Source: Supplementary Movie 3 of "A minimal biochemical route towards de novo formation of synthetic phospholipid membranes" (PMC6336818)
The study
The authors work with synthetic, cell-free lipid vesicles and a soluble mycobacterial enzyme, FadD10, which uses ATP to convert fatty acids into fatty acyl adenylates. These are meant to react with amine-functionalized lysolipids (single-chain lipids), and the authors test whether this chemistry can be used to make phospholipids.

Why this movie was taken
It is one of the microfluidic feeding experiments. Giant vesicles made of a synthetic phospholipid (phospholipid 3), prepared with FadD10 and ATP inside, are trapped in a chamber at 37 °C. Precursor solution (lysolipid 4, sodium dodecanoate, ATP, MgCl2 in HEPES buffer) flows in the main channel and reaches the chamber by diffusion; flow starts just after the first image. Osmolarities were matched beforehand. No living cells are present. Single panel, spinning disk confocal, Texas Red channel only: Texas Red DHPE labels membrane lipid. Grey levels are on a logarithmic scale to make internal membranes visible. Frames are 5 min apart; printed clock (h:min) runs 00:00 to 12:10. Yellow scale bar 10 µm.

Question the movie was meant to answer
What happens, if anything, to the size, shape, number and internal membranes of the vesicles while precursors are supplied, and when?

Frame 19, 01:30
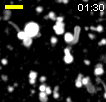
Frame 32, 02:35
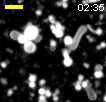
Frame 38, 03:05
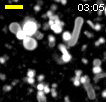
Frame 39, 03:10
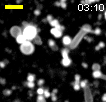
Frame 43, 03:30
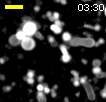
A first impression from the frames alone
Outgrowth membranes keep much of their label brightness while their area multiplies. Seen: the bulb widens from about 5 to nearly 10 µm (area up roughly 3.5-4 times if spherical), yet its rim stays bright and the side bud's rim stays a similar grey for hours. No new Texas Red DHPE is supplied, so purely new lipid made in place should dilute the dye several-fold. Inference: either labelled lipid flows in from a bright, probably multilamellar parent, or a continuous membrane re-equilibrates dye with that parent. Growth could then be largely unpacking of stored bilayer, perhaps triggered by the chemistry, rather than new synthesis alone. The log display may hide a two- to four-fold fall, so raw data are needed.

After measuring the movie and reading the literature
One vesicle bud keeps its dye while growing
One of five measured vesicle outgrowths stayed almost as bright while its surface grew two- to three-fold, which hints that dyed membrane reached it from its packed parent vesicle, but the other four dimmed and the cause was not tested.

Giant vesicles fed with lipid precursors put out bulbs, buds and tubes over twelve hours. The dye sits in the starting membrane, so an outgrowth built only of new lipid should fade as it enlarges. The first reader said the rims keep much of their brightness and suspected labelled membrane from the parent.

The deciding tests cannot be run: the movie is log-scaled with unpublished gain, the parent is saturated, and there is no bleaching standard. What can be measured is rim grey against area. Of five outgrowths measured, one stays clearly bright. The side bud goes from 150 to 147 grey (late median 133) as its area grows two- to three-fold, a slope of -8 ± 5 grey per e-fold of area. The bulb dims from 226 to 185 while growing 2.4-fold, then fades further without growth. The tube, a lower-right vesicle and a shell in movie 4 dim enough that dilution plus bleaching could account for them. The claim that outgrowths in general keep their label is therefore not supported; for one bud it is.

How much should dilution cost? Assumed camera ranges give at least 29-69 grey per e-fold, and one rim contact suggests about 55 (weak). The bud falls less than that, and bleaching could only have steepened its fall. But with the smallest area gain and lowest gain setting the expected loss is about 23 grey against 17 seen, so the margin can be small. With a gain near 55 the bulb's fall equals simple dilution.

The likeliest reading, just over even odds, is that labelled lipid reaches the bud from the parent. The parent's bright core shrinks, and the paper shows such parents to be multilamellar and able to unfold sheets under osmotic swelling alone. Whether stored bilayer unpacks or dye merely mixes through an open neck is untested. The unreactive control shows no such outgrowths and dissolves, so the chemistry is needed; it does not say how much of the new area is new lipid.

The authors ascribe growth to synthesis from that control and a separate HPLC experiment, and in review cite a bulk FRET assay. I found no dye budget in what I read. A multilamellar reservoir feeding an attached vesicle is already known. What is new is only a hint that this may contribute here. Linear z-stacks, or bleaching one outgrowth, would decide.

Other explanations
1. New unlabelled lipid only, no supply: allowed for 4 of 5 outgrowths; disfavoured, not excluded, for the bud. About 0.25.
2. New synthesis in parent plus outgrowth with dye mixing through the neck: fits, inseparable from unpacking; part of the 0.55 (about 0.25 of it).
3. Physical unpacking of stored bilayer as main source: part of the 0.55 (about 0.30).
4. Log display or focus hides a real fall: bud scatter is 10-20 grey and display settings are unknown. About 0.15.
5. Release of self-quenching: unlikely, dye about 0.025 mol% (arithmetic from recipe). About 0.02.
6. Osmotic unfolding alone: osmolarities were matched and the unreactive control shows no outgrowths. About 0.03.

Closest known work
Nearest opened: PMC7441142 (by passages): a multilamellar vesicle acts as lipid reservoir for an attached giant vesicle that forms new interconnected vesicles until the reservoir is exhausted. Same: reservoir-fed new membrane. Different: calcium and pipette driven, inward, no synthesis. PMC6336818 (source, opened): same vesicles and their multilamellarity, no label budget. PMC6336860 (opened by passages): budding linked to phospholipid production, with surface area analysis; no dye-dilution test in the passages read. Not opened: PMC6510758, PMC7455746, PMC11638963 (abstracts only). What is left as new: a hint, from one bud, that stored labelled membrane contributes in this synthesis-driven system.

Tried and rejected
Log gain from rim contacts: only f62 usable; others show no consistent rise or lie near the saturated parent. Summed dye: parent saturated. First movie 4 shell fit locked on the bright core; redone. Movie 4 as a repeat: withdrawn, because raw rim grey falls. Seven-fold bud gain from f26: withdrawn, because neck rays contaminate the radius. Blobs as bleaching standard: shedding and tracking merges. Control blobs: tracks jump and vesicles dissolve. Tube constancy: rim drops at f38-43.

